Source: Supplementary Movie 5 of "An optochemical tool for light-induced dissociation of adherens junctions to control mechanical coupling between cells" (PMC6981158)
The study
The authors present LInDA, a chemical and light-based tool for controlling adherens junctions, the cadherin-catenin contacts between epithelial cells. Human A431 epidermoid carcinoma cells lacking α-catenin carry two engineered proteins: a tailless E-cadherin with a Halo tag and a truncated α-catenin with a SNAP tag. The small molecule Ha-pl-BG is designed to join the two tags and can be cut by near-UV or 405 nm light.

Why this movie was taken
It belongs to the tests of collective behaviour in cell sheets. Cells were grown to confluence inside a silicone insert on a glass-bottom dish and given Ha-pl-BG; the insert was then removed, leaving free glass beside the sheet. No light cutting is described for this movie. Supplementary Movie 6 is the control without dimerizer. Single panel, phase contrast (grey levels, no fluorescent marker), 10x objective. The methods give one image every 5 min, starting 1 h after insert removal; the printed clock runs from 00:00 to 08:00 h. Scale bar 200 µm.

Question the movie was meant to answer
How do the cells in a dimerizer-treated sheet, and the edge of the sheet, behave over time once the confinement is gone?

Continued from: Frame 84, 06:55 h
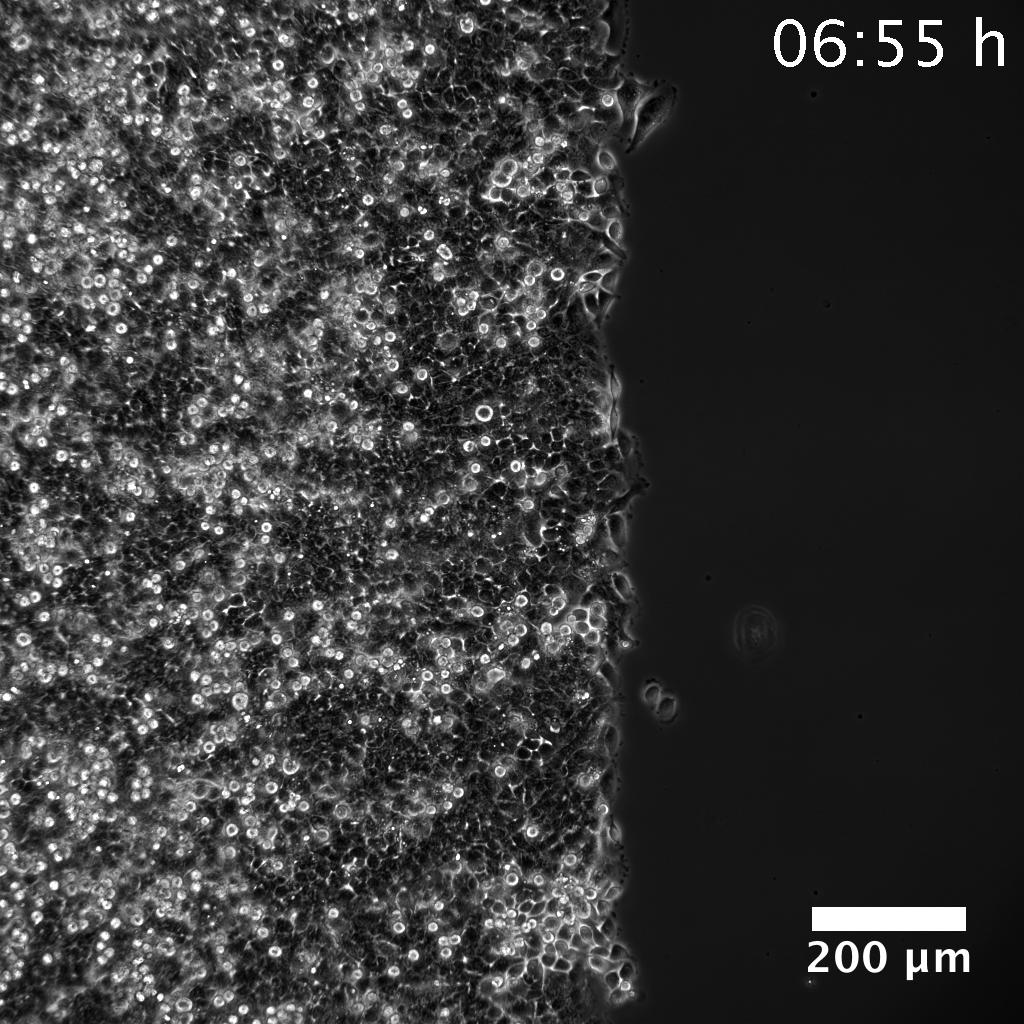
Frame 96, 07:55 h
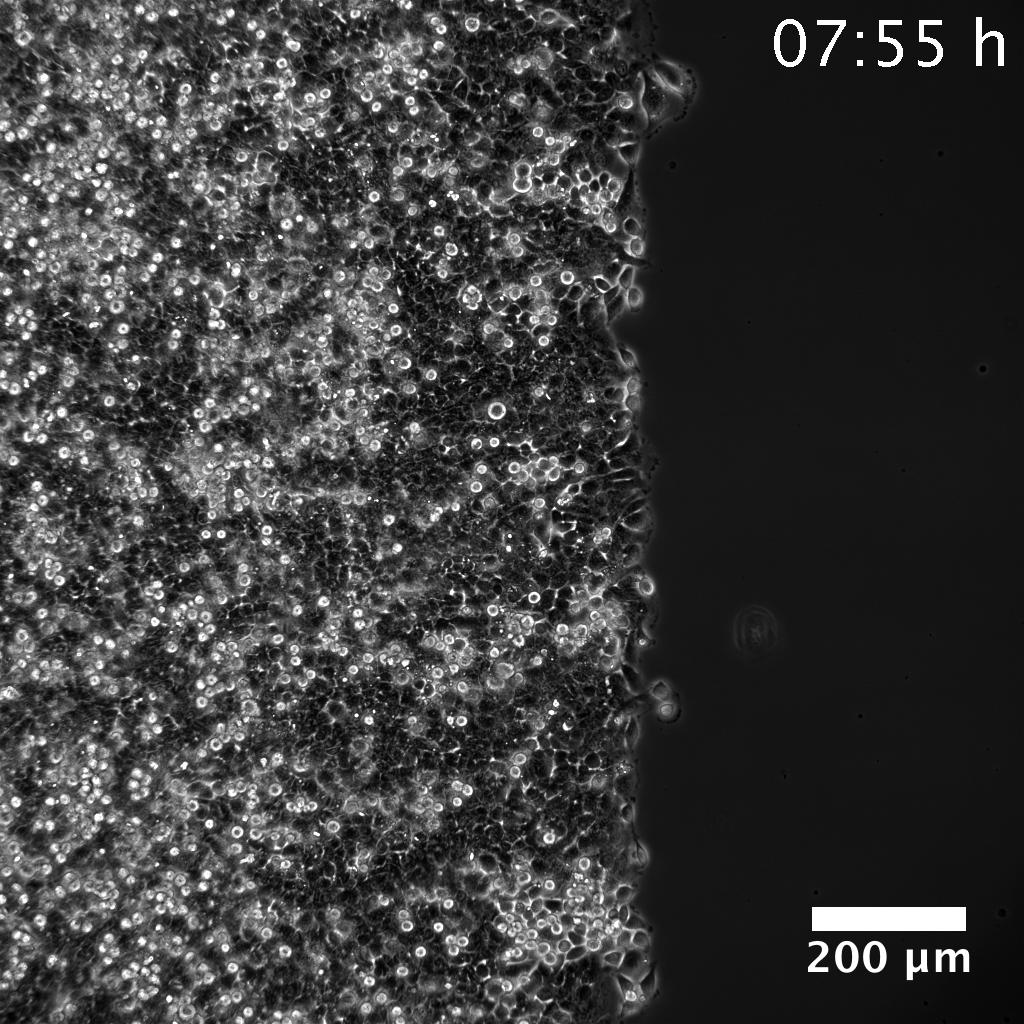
The sheet ends as one joined front and at its fastest, gaining about 25–29 µm in this hour, against 17–18 µm in the first, and about 170 µm in all. At the bulge, the leader rebuilds an outward lamella and gains about 30 µm, so its loss of polarity was temporary. The neighbour behind it also extends a lamella, and the two cells now share the tip. The front cell that surged midway along the border draws back its process and neighbours fill in beside it, so again no multicellular finger forms.

Followers 80–270 µm back still move outward by 10–18 µm, less with depth, while the deepest cells hardly move. The front now outruns cells 200 µm back more than before, and cells behind the midway margin are drawn out toward the glass, so the border zone is probably being stretched.

From about 07:30 an elongated front cell rounds up and brightens without leaving the margin; it may be entering mitosis. The cluster of rounded cells behind that stretch, present since about 05:00, is still there, so lasting pile-up is likelier than a brief contraction.

A front cell's process now appears to touch the isolated pair; phase contrast cannot show whether a junction forms.

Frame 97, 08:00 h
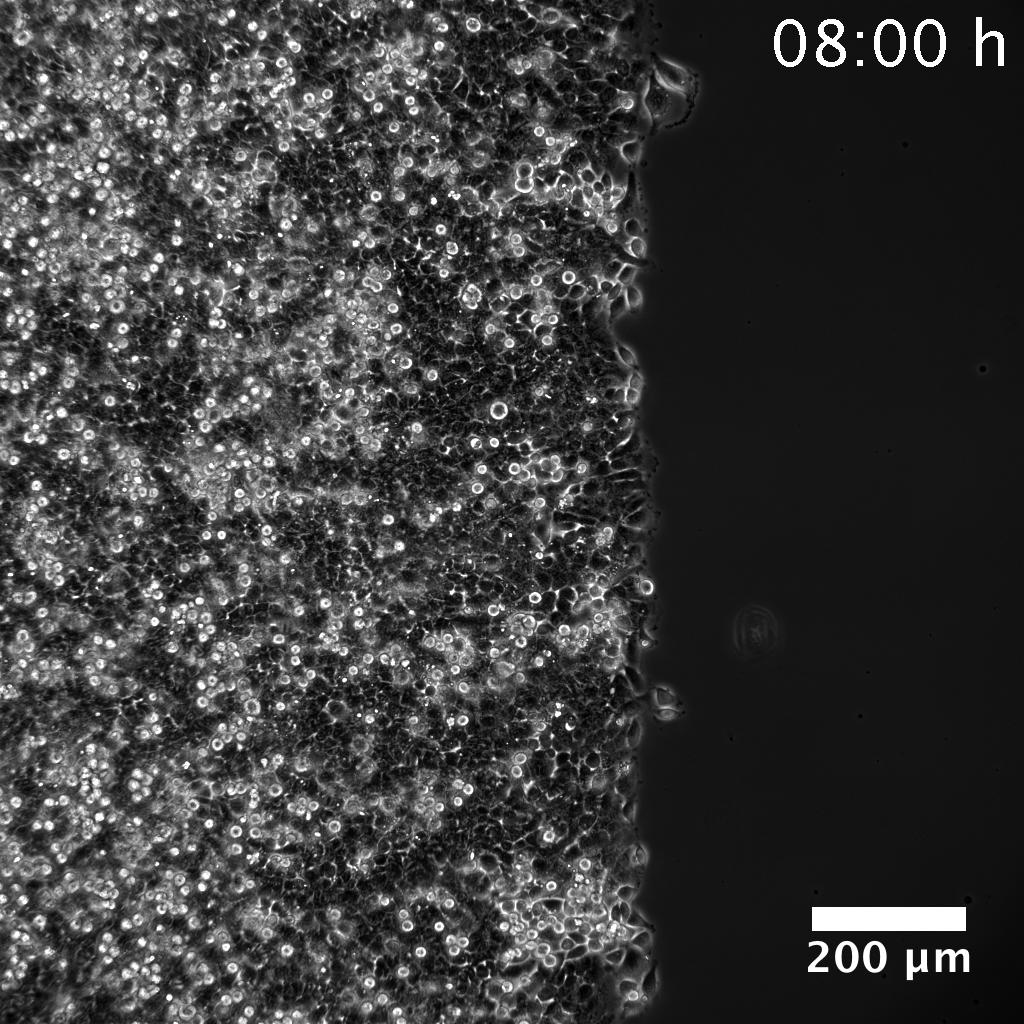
A front cell beside the bright cluster completes its rounding in these last five minutes, becoming a bright ring at the margin. It may be in mitosis, like the front cell that divided earlier, but no split is shown. The sheet otherwise continues as one joined front: a large rounded cell nearly 200 µm behind the margin moves outward by only about 2–3 µm, deep cells stay put, and the rounded clusters persist.

The isolated pair beside the margin also changes quickly: its bright, rounded bodies become flatter and dimmer, with a thin outline around them. The pair is probably re-spreading, as it has before. Shape can turn over in minutes through actin remodelling, while the sheet needs hours to travel. A front cell's process still lies close to the pair, but neither a lasting junction nor the pair's incorporation into the sheet is shown.

Over eight hours, the dimerizer-treated sheet thus advanced cohesively and with rising speed, without scattering or fingering. This fits rebuilt cadherin–actin coupling, but crowding and other adhesions could contribute, so the cause still has to be judged against the no-dimerizer control.

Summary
In these α-catenin-deficient A431 cells, Ha-pl-BG is meant to bridge tailless E-cadherin to truncated α-catenin, which binds actin, so neighbours can pull on one another. At 00:00 h the crowded sheet still kept the insert's straight border. Front cells then flattened onto the glass, probably by actin-driven lamellae, and the sheet advanced about 170 µm by 08:00 h, speeding up from 17–18 µm in the first hour to 25–29 µm in the last. Movement reached backward: cells 200 µm behind the front moved about 4 µm in the first hour and about 16 µm per hour by 06:00 h, then eased slightly as the front quickened; the deepest cells hardly moved. From about 03:00 h one leader made a shallow bulge. A neighbour followed it out after 05:00 h; the leader narrowed by 06:55 h, then rebuilt its lamella beside this neighbour. One front cell rounded by 02:20 h and divided at about 03:05 h, its daughters staying at the margin. Rebuilt junctions could relay traction, but relief of crowding could also produce this gradient.

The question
The dimerizer-treated sheet invades free glass as one connected, gradually accelerating front. Front cells spread, stretch, divide and change leadership, but none was seen leaving and no multicellular finger formed. The frames at 00:00, 02:00, 05:00, 06:55 and 08:00 h show this: the border roughens yet stays continuous, and followers move outward less with depth. In the untreated control (Movie 6) the front gains only about 100 µm and becomes far more ragged, and one front cell pulls almost free. Its cells are not slower: those 100–300 µm back move as fast but in scattered directions, whereas treated cells head almost uniformly outward. Dimerizer thus goes with coordination more than with cell speed. It answers only partly why, because phase contrast shows neither linkage nor force, each condition is one field, and the treated sheet already looks tighter and more crowded at 00:00 h.

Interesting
Bright, rounded cells more than double across the sheet between 00:00 and 08:00 h, while the untreated sheet starts with more and gains about half again. Roughly half of those in the treated sheet's interior at 00:00 h can be followed for two hours, much longer than the 45 minutes the front cell stayed round before dividing, so most are probably not mitotic. They could be dying, or extruded by crowding. I am fairly sure of the increase, unsure of the cause. Histone-labelled nuclei, a caspase reporter and confocal sections would separate these, with untreated sheets for comparison.

The isolated pair rounds and re-spreads repeatedly yet stays almost in place while the sheet advances about 170 µm to meet it. Directed travel may need a sheet behind the cells, through crowding or polarity cues. The stasis is clear, but one pair proves little. Tracking many sparse cells and pairs, with and without dimerizer, would test this.

The bulge leader protrudes for hours but is joined at its tip by only one neighbour, and temporarily loses its outward lamella. In another epithelium, followers pull on and select leaders, and a leader's territory is limited by how far force is transmitted (PMC6110746). Here lateral neighbours may restrain it, or truncated α-catenin may lack regulation needed for leader–follower organisation. The behaviour is clear; both explanations are guesses. Traction microscopy, local 405 nm cutting beside a leader, and full-length α-catenin rescue could distinguish them.

